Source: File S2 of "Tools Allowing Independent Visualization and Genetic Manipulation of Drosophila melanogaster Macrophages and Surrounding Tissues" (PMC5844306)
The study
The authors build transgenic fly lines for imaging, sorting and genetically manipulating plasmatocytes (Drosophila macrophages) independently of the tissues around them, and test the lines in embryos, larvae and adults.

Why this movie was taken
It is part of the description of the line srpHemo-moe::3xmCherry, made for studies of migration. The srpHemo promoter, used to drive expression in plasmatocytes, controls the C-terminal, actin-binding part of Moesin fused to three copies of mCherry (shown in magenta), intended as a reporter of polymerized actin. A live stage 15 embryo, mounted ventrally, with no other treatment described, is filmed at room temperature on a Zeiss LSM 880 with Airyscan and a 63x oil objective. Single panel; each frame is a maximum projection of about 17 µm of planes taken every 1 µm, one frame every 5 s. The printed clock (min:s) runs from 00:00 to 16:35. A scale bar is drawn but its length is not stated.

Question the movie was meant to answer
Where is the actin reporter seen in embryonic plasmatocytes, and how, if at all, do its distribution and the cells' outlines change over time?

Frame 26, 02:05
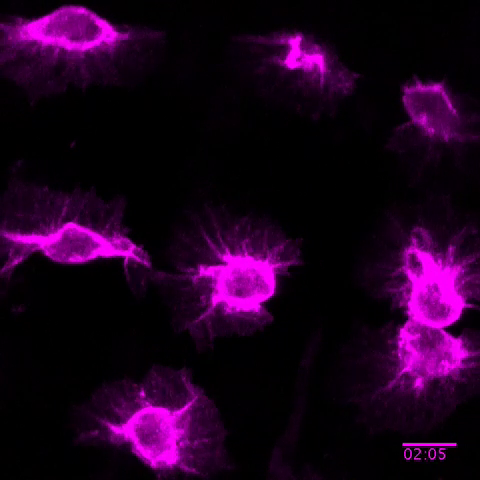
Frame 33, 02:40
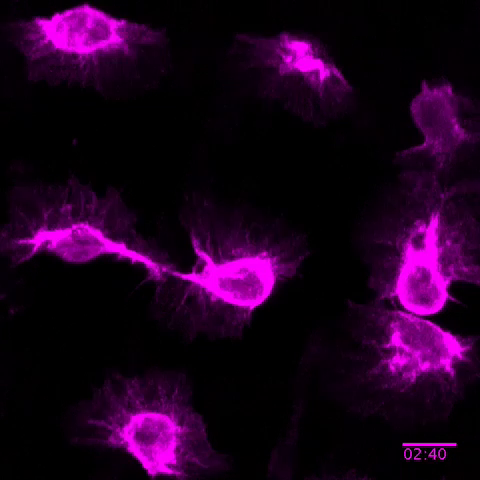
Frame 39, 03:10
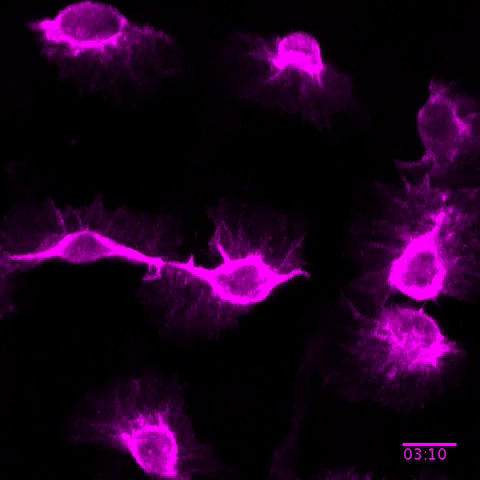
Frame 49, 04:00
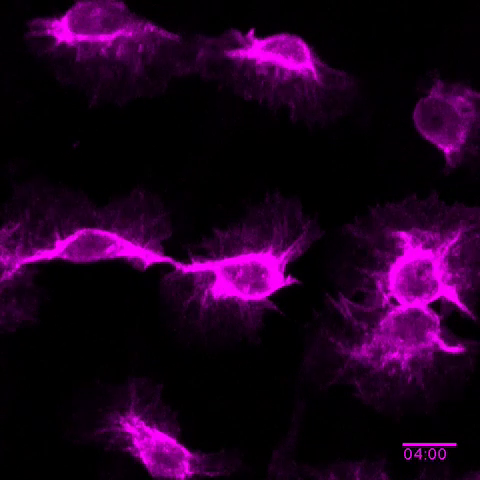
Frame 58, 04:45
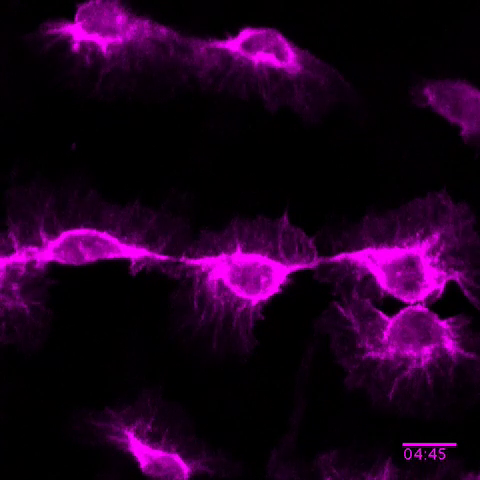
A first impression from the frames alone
One contact strand lasts about four minutes and ends in close approach rather than prompt recoil. Seen: the faint link of about 02:05 becomes a thick strand by 02:35, persists through 05:55 and shortens to a stub by 06:35 as the left body moves in. In the same movie the central-upper strand is strong for under a minute, and the central-lowest contact parts soon after alignment. Inference: the long-lived link may be a different adhesive state from a repulsion contact, or the same structure held by balanced pulls, since the left cell is also attached at its far end. Overlapping protrusions in projection could look alike.

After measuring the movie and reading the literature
Two fly macrophages stay linked for nine minutes
In one fly embryo, two macrophages joined by an actin strand drew together instead of springing apart and stayed in contact for about nine minutes before separating, longer than the two or so minutes reported for typical collisions; why is not known.

What cannot be tested comes first. The movie carries one actin reporter in projection, so adhesion, force and a true junction are inferred, and a test of my own main idea came out against it.

Macrophages in the fly embryo normally collide, join through a brief actin fibre, and retreat. The first reader noted one pair whose strand lasted about four minutes and ended with the cells close together.

The strand is there. Between the left and central cells it rises at frame 23, is strong by frame 33 and stays unbroken to frame 136, whatever seed positions are used. It is a narrow ridge following both cells, although saturation overstates its thickness.

The ending needs correcting. At 06:35 the strand has shortened, but the contact continues as body-to-body contact and several bridges, then parts at about 11:20 with both cells moving away. The contact lasts about nine minutes and does end in separation. Fig 1H of the source paper appears to show this pair at about 10:45, still touching, simply as an example of the actin marker.

I first thought that the strand shortened because links to other neighbours failed. Timing argues against this. The cells begin to close at frame 63-64 (range 57-66.5), before the right-hand link is lost at frame 67, although it was already weakening. When the same pair meets again they close from 30 to 18 um while a right-hand link is still present. Outside-link loss leads the approach in 0 of 2 cases. The far-left link does collapse from frame 65, but while the left cell is itself moving right, so order gives no cause.

The separate-adhesive-state idea is also untested. The four stronger contacts last 1, 2.2, at least 2.3 and 9 minutes. That is one long contact out of four, too few to show two groups. In 2 of 2 contacts of this pair the cells come closer while touching; this is one pair in one embryo and says nothing yet about macrophages in general.

The nearest opened paper, PMC4398973, establishes the fibre, its adhesion punctum and its tension in these cells, with contact of roughly 137 s before retraction (my sum) and longer contact in myosin II mutants. PMC8321020 plots contact times for control macrophages, but I could not view the plot, so nine minutes may be within the known spread. What remains as new is modest: one long contact in which the cells draw together before a delayed separation.

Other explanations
1) Balanced outside pulls: the strand shortens when outside links fail. About 8%, lowered from my first draft after a check. AGAINST: in the long contact, closing begins at f63-64 (fit range f57-66.5, three segmentations) and C turns left at f61-62, before the C-right link is lost at f67 (45 at f66, 7 at f67); that link was already weakening (83 at f63, 46 at f65). In the second L-C contact the pair closes from 30 to 18 um (f168-180) while a right-hand link is still present (41-98). So outside-link loss leads the closing in 0 of 2 approaches. FOR: the far-left link does collapse over f65-83 (about 183 to <10), but this overlaps L's own rightward movement.
2) Distinct, more adhesive state (first reader): about 10%. FOR: duration. AGAINST: the same pair's second contact was already weakening after 2.3 min; no marker.
3) Overlap without a junction in the 17 um projection: about 5% for the strand phase. AGAINST: the ridge follows both bodies for about 47 frames. It cannot be excluded for f86-125, when bodies overlap.
4) Reporter effect of the extra moesin actin-binding domain: about 7%. Moesin loss perturbs CIL; no control movie at this scale.

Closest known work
Nearest: PMC4398973 (Davis 2015, opened). Same: embryonic haemocytes in the ventral space, transient actin fibre between colliding cells, later separation. Lamella contact 105 +/- 22 s before microtubule alignment, retraction 32 +/- 22 s after; myosin II mutants stay longer in contact. Left as new: one wild-type-like contact of about 9 min in which the bodies close in before parting.
PMC8321020 (opened): time in contact for 24 control and 39 Shot-mutant interactions, one example 180 s; distribution in its Fig 11b, not viewable here, so 9 min may lie within it.
PMC11802916 (opened): Moesin loss perturbs CIL.
PMC5161303 (opened): sticking, reversal, walk-past and chaining as collision outcomes, neural crest and simulation.
PMC4761371 (opened): CIL review; early report of amoebocytes that stick, then separate.
PMC2878950 and PMC3509721 could not be opened.

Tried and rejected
Outside-tether failure as the trigger for shortening: failed when timed, 0 of 2 approaches. Two classes of contact lifetime: too few contacts. Contact ending at 06:35: wrong. Intensity-peak tracking merged the cells; replaced by hand-seeded tracking. Drift from static background failed. Files S1 and S3: wrong scale and label.

